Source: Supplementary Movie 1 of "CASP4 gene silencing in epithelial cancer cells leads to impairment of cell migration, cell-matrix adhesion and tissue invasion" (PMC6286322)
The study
The authors change the level of CASP4, an inflammatory caspase, in human epithelial cancer cell lines and test how the cells migrate, adhere to each other and to the substrate, and spread in mice.

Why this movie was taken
It is a time-lapse wound healing assay on stable lines derived from human A431 epidermoid carcinoma cells. Left panel, LR1.2: control line carrying a scrambled miRNA. Right panel, LR4.2: line carrying a lentiviral miRNA against CASP4, with very low or undetectable CASP4. Green is EGFP, expressed along with the miRNA; it labels the cells and is not an activity reporter. The cell-free gap was made by removing a culture insert (nominal gap 500 µm). Spinning disk confocal, dry 20x objective; each panel is a mosaic of 4 x 5 tiled fields, so straight seams come from tiling. One image every 15 min for 20 h; clock printed in blue. Scale bars 310 µm (left) and 230 µm (right), so the two panels are at different magnifications.

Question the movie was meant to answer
How do the cells at the two sides of the gap behave over 20 h, and does this differ between control and CASP4-silenced cells?

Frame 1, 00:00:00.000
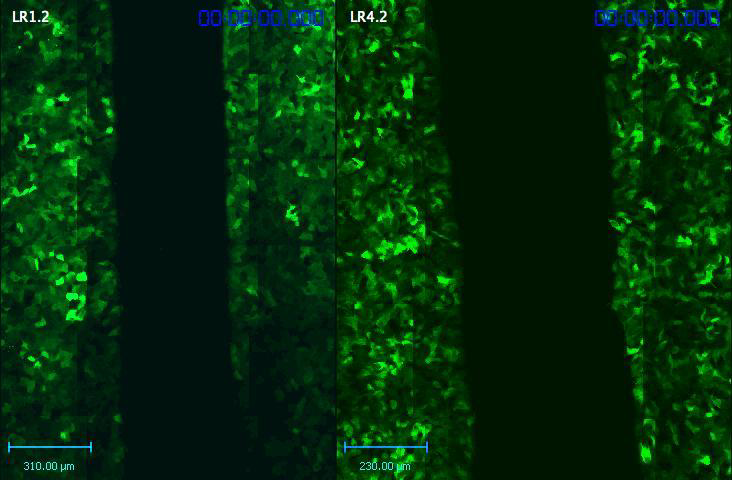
Two A431 epidermoid carcinoma sheets, one control (LR1.2) and one CASP4-silenced (LR4.2), have just lost the barrier that confined them, and each now faces open substrate. A431 cells are epithelial: cadherin junctions tie neighbours together, while integrin adhesions grip the substrate. In epithelial sheets generally, a free edge relieves crowding and contact inhibition, so border cells extend Rac- and Arp2/3-driven lamellipodia, pull on new adhesions and draw along the followers attached to them. Closure therefore depends on protrusion, adhesion turnover and cell–cell cohesion together. CASP4 is best known for inflammatory signalling and pyroptosis; the test here is whether losing it alters this collective movement.

At time zero neither sheet has visibly begun to advance. Both borders are nearly straight, the shape left by the insert, and the gaps are empty. Because the insert was lifted rather than the cells scraped, the edge cells should be largely undamaged. Corrected for magnification, the control gap is about 405–430 µm wide and the silenced one about 420–465 µm, so the two lines start nearly level even though the silenced gap looks much wider. EGFP varies from cell to cell in both lines, probably reflecting differences in transgene expression. Many bright LR4.2 cells look angular or elongated, but the higher magnification makes comparing shape with the control uncertain.

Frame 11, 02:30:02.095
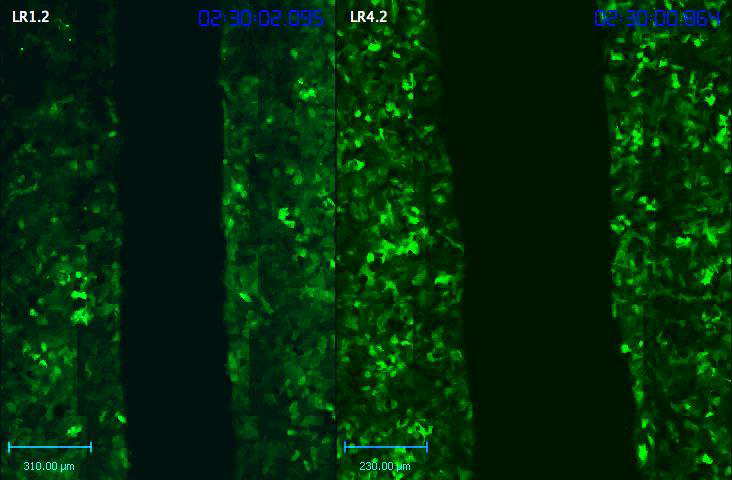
Both sheets are still in a slow opening phase of migration. The control margins have crept inward by roughly 10–15 µm per side, less than a cell diameter or so, and have become slightly uneven. This is not edge spreading alone: bright control cells behind both margins already move about 7–22 µm toward the gap, so the followers are mobilised from the start. The CASP4-silenced margins have moved only a few micrometres, within measurement error, and their followers show no net shift; a difference is hinted at but not yet firm.

In other epithelia, such a slow start reflects the time border cells need to polarise, build new integrin adhesions and transmit pull to followers through their junctions; that is probably happening here, though EGFP shows neither adhesions nor actin. Both borders remain continuous, with no cells visibly escaping into the gap. Behind them, bright LR4.2 cells change shape among their neighbours, so the sheet is not inert. The control dims in one region behind one edge while the diagonally opposite region brightens, which points to a shift of the focal plane rather than bleaching or cell loss.

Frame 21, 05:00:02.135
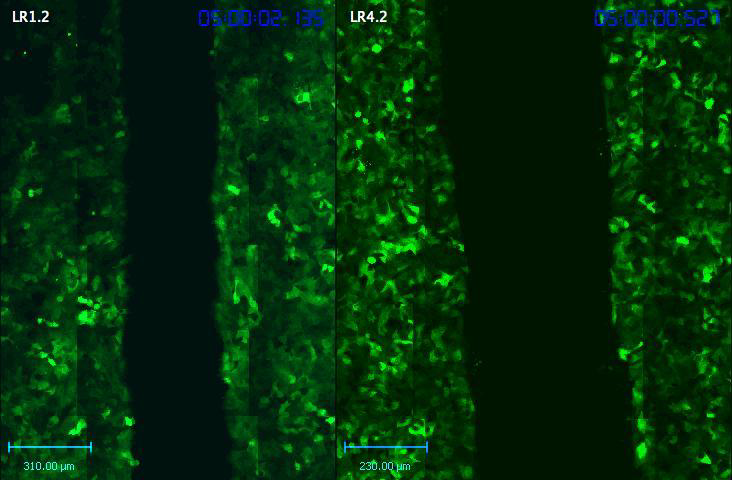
The control epidermoid sheet has moved from a slow start into steady collective migration, while the CASP4-silenced sheet has barely advanced. The control gap narrows by about 50–55 µm over these 2.5 h, roughly 11 µm/h per margin, and the margin develops shallow bulges. Bright control cells well behind the border shift about 18–30 µm toward the gap, close to the margin's own advance, so followers travel with the edge. That fits border traction transmitted through cell–cell junctions, though followers may also crawl themselves.

LR4.2 cells are not inert: some change shape, and one elongated cell whose tip already touched the border shortens against it. Yet most bright cells keep their positions, and the gap closes by only about 10 µm, near measurement error. They remodel without net forward movement, suggesting poor polarisation, adhesion turnover or force transmission; EGFP cannot say which. In leukocytes, mouse caspase-11 promotes migration through Aip1–cofilin actin turnover (reviewed in the discussion of PMC4685268); a similar role here is a guess, and clonal differences remain possible.

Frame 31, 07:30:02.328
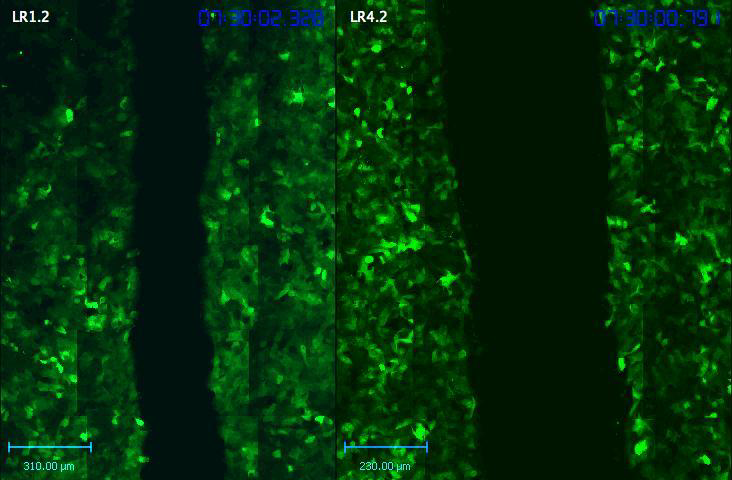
The control sheet is speeding up while the CASP4-silenced sheet still advances only marginally. The control gap narrows by about 70–75 µm in 2.5 h, roughly 15 µm/h per margin against about 11 before, and is now about 245–285 µm wide.

Control followers keep pace in a gently graded way: the margins move about 37 µm each, while bright cells some 200–430 µm behind, as far back as the field shows, move about 26–33 µm the same way. A moving zone this deep fits mechanical coupling through junctions, with the front rows probably spreading slightly; division alone would not readily produce such ordered displacement. The margins bulge gently, but no cell breaks away, so the cells still advance as a sheet.

The LR4.2 gap closes by only about 10–20 µm. Inner cells still change shape but move only a few micrometres even close to the border, so a simple delay in starting looks less likely than a persistent deficit in directed movement, though its cause remains unresolved.

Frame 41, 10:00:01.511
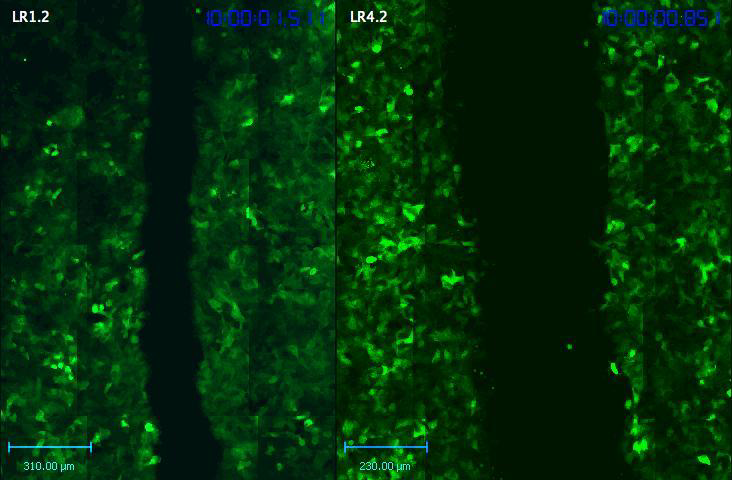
The control sheet keeps advancing collectively, while the CASP4-silenced sheet begins to gain ground slowly and only in places. The control gap narrows by about 75–105 µm, roughly 15–20 µm/h per margin, to about 165–190 µm, less than half its starting width. Control cells just behind the margins move about 37–44 µm, and bright followers 250–450 µm back on both sides still move about 30 µm, so the pull or drive toward the gap fades only mildly with depth. On one side some cells stretch obliquely and regroup, so cohesion is combined with local rearrangement.

The LR4.2 gap closes by about 20–30 µm along one stretch and by under 10 µm elsewhere, and a few elongated border cells now protrude locally, so protrusion is not abolished. One small, rounded EGFP-positive body leaves the LR4.2 margin and moves about 100 µm into the gap within about an hour, some 70 µm of it in 30 min, then nearly stops. That abrupt motion suits a shed cell or fragment drifting better than a crawling leader. Weakened adhesion could explain it, but so could death or pre-existing loose material; one body cannot decide.

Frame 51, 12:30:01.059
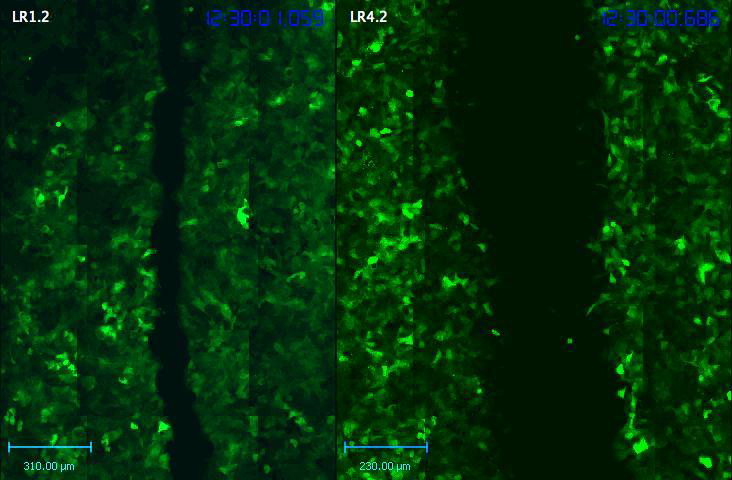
The control sheet keeps a steady collective advance and its two fronts are close to meeting, while the CASP4-silenced border makes its largest, but very uneven, gain. The control gap narrows by about 75–95 µm (15–19 µm/h per margin) to about 70–115 µm, and at one pair of bulges only about 20–30 µm remains, with no contact yet. Control cells near the margins move about 37 µm and followers 300–450 µm behind about 25–30 µm, so nearly the whole visible sheet travels together, with modest spreading or rearrangement of the front rows. Two rounded neighbours loosen into an angular group; they may be daughters respreading after division, but no division is resolved.

The LR4.2 gap closes by about 20–30 µm in most places and 45–70 µm along its most active stretch, where elongated border cells reach forward. Their followers do not come along: a bright cell that was about 70 µm behind the margin stays put while the margin ahead of it advances some 30 µm. Front cells thus move off from a stationary sheet, suggesting that coupling or coordination fails more than protrusion, though EGFP cannot show junctions or adhesions. The isolated body only jitters in place, further evidence against a crawling leader.

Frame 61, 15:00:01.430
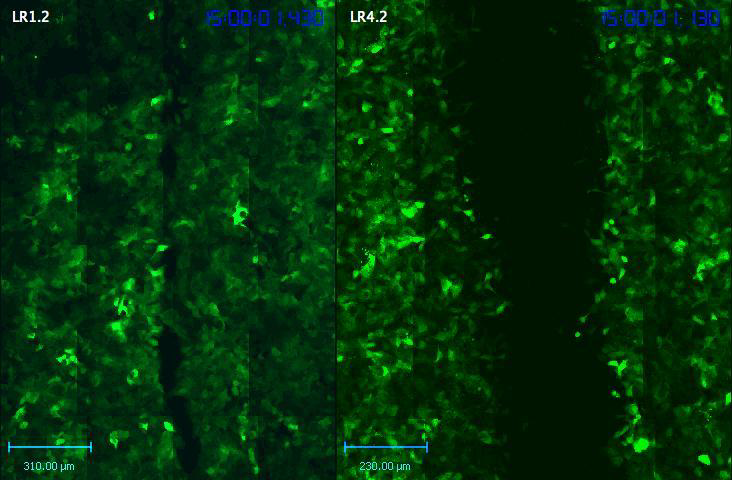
The two control fronts are now meeting, and the sheet has gone from open advance to sealing, while the CASP4-silenced sheet gains only limited ground. Opposing control bulges narrow the gap almost to touching at one site by about 13:00–13:15. Apparent contacts then spread, leaving separated pockets and a still-open stretch about 40–55 µm wide. The uneven margin, then, sets where closure begins. Bright cells stay on their own side of the seam with no obvious overriding, which suggests contact inhibition and probably new cadherin junctions, though EGFP cannot show them. Both sides still advance, typical cells moving about 22–29 µm, but unevenly: one cluster moves about 55 µm and a bright follower on the opposite side only about 15 µm.

The LR4.2 gap closes by about 10–45 µm in most places, mainly through individual border cells reaching forward, while bright inner cells hardly move. One spindle-shaped border cell stands well ahead of its neighbours and stretches to within about 45 µm of the isolated body. That body shifts back and forth by 20–40 µm between images without net movement, so nothing yet shows it being pulled or crawling.

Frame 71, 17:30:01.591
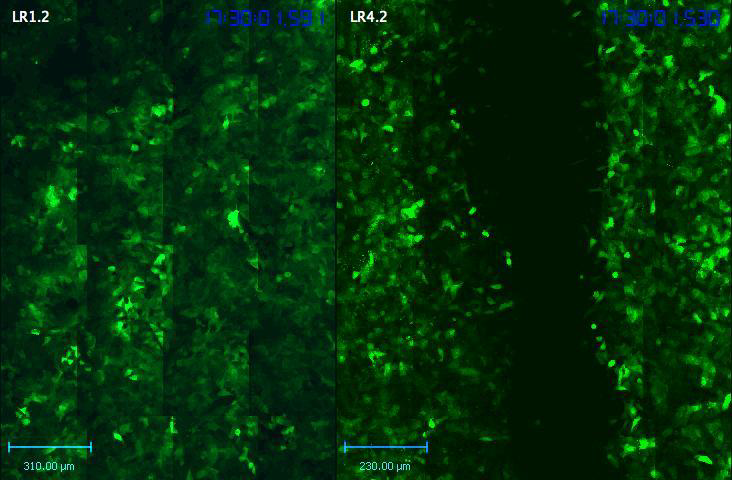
The control sheet completes closure while the CASP4-silenced wound stays open. The control's remaining slits shrink from their ends and sides, and by about 17:00 EGFP-positive tissue is nearly continuous across the former gap, though a tile seam along it could hide a fine slit. Closing the last 40–55 µm in about 1.5 h needs no more than the earlier crawling speed, so a purse-string is possible but not required. Bright cells still do not visibly override the seam, and the sheets behind slow to about 11–22 µm over the interval. Beside the seam, one rounded cell becomes two small adjoining bodies at 15:45 that then elongate, probably a division. Farther back, a branched bright cell or group draws in its arms and becomes compact, local remodelling of unclear cause.

The LR4.2 gap narrows locally by about 10–20 µm and hardly at all elsewhere, and bright inner cells hold position. Several bright border cells are rounded, which could mean weak adhesion, mitosis or death. The outstretched border cell withdraws by about 16:30, and between about 16:15 and 17:00 the isolated body returns about 70 µm to the margin. Recapture by border cells, or crawling, is possible, so a purely passive reading of this body no longer holds.

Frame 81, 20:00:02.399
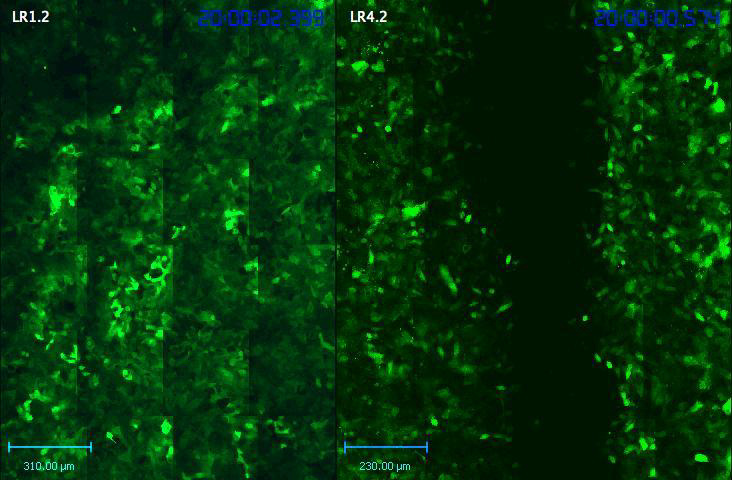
The control sheet has switched from migrating to settling as a closed layer, while the CASP4-silenced sheet still faces open substrate and has stopped gaining ground. No gap reopens along the control seam over 2.5 h, which strengthens the earlier reading of closure. Bright control cells keep changing shape but mostly drift less than about 15 µm: one compact group spreads short arms in place, and another rearranges into a ring around dimmer cells. Cells on one side still edge toward the seam while those just across it shift slightly back, so some push between the sheets may persist. With no free edge left, contact inhibition has probably removed the directional cue while junctions continue to remodel.

The LR4.2 gap shows no net closure in this interval, with local changes of only about 10 µm either way. It remains about 230–250 µm across its narrower stretch, nearer 200 µm between the foremost cells, and about 350–410 µm at its widest. The rounded body that had rejoined the margin moves about 50 µm by 19:15, mostly along the border, then stops; a smaller neighbour slips off the margin, dims and is gone by about 19:30, as a detaching cell or fragment would. Inside the sheet, a branched cell becomes rod-like in place. Low CASP4 thus accompanies poor collective movement, with shape change preserved. Whether adhesion, actin turnover or clonal difference explains this cannot be read from EGFP.

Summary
Epithelial wound closure joins protrusion and integrin traction at the free edge to pull passed through cell–cell junctions. Contact with the opposing sheet then removes the free edge. The control A431 sheet went through the whole sequence. Each margin advanced at about 6 µm/h in the first 2.5 h, about 11 µm/h by 5 h and 15–17 µm/h on average from 5 to 12.5 h. Followers moved with the edge from the start, as far back as the field shows (over 400 µm), only somewhat less than the border cells. Opposing bulges first nearly touched at about 13:00–13:15, and the layer was nearly continuous by about 17:00. By 20 h cells still changed shape but hardly advanced, as expected of contact inhibition.

CASP4-silenced cells started from a similar gap (about 420–465 µm against 405–430 µm) and also changed shape and protruded, but their sheets moved little. About half of their total gain came before 10 h; it was fastest between 7.5 and 12.5 h, came largely from border cells along one stretch, and was nil after 17.5 h. By 20 h about 230–410 µm remained open. Bright cells behind the border stayed almost where they began.

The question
In the control, the two sides advance as cohesive sheets, meet and seal. In the silenced line, both margins advance slowly and unevenly, stop and never meet. The movie clearly shows this difference: the gaps are alike at 0 h, diverge by 5 h, and are far apart at 10 h (about 185 against 385 µm on average); at 15 h the control fronts are meeting, and at 20 h only the silenced gap is open. The different magnifications do not explain it. Whether CASP4 loss causes it is only partly answered, because the movie compares one stable line with one other, without rescue or replicates. EGFP also cannot separate failed adhesion, actin turnover, polarity or cohesion.

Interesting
1. LR4.2 borders become loose, with separate, spindle-shaped or rounded bright cells by 15–20 h, and one margin advances more than the other. In its most active stretch the outermost cells gain about 110 µm over 20 h while a bright cell initially some 50 µm behind them moves only about 25 µm. This could mean weakened cell–cell cohesion, although dim neighbours may hide contacts. Fairly sure of the pattern, unsure of its cause. Test with E-cadherin and membrane imaging and with junction-strength assays.

2. A few bright LR4.2 cells seem to break into clusters of small EGFP-positive dots (5, 10 and 15 h). This could be cell death or debris. Low confidence: the dots do not become measurably more frequent with time, and a difference from the control is not established. Test with annexin V, a membrane-impermeant dye and cleaved caspase-3, counting both lines.

3. Control followers move with the edge across the whole visible depth, with only a mild fall-off (about 35–44 µm per 2.5 h near the front and 24–33 µm some 300–450 µm back, between 7.5 and 12.5 h), whereas LR4.2 followers move only a few micrometres. This suggests far-reaching junctional pull or active crawling by followers in the control, and its absence in the silenced line. Fairly sure of the contrast, unsure of its source. Test with velocity mapping and traction microscopy, with and without α-catenin depletion, then repeat in CASP4-rescued cells.

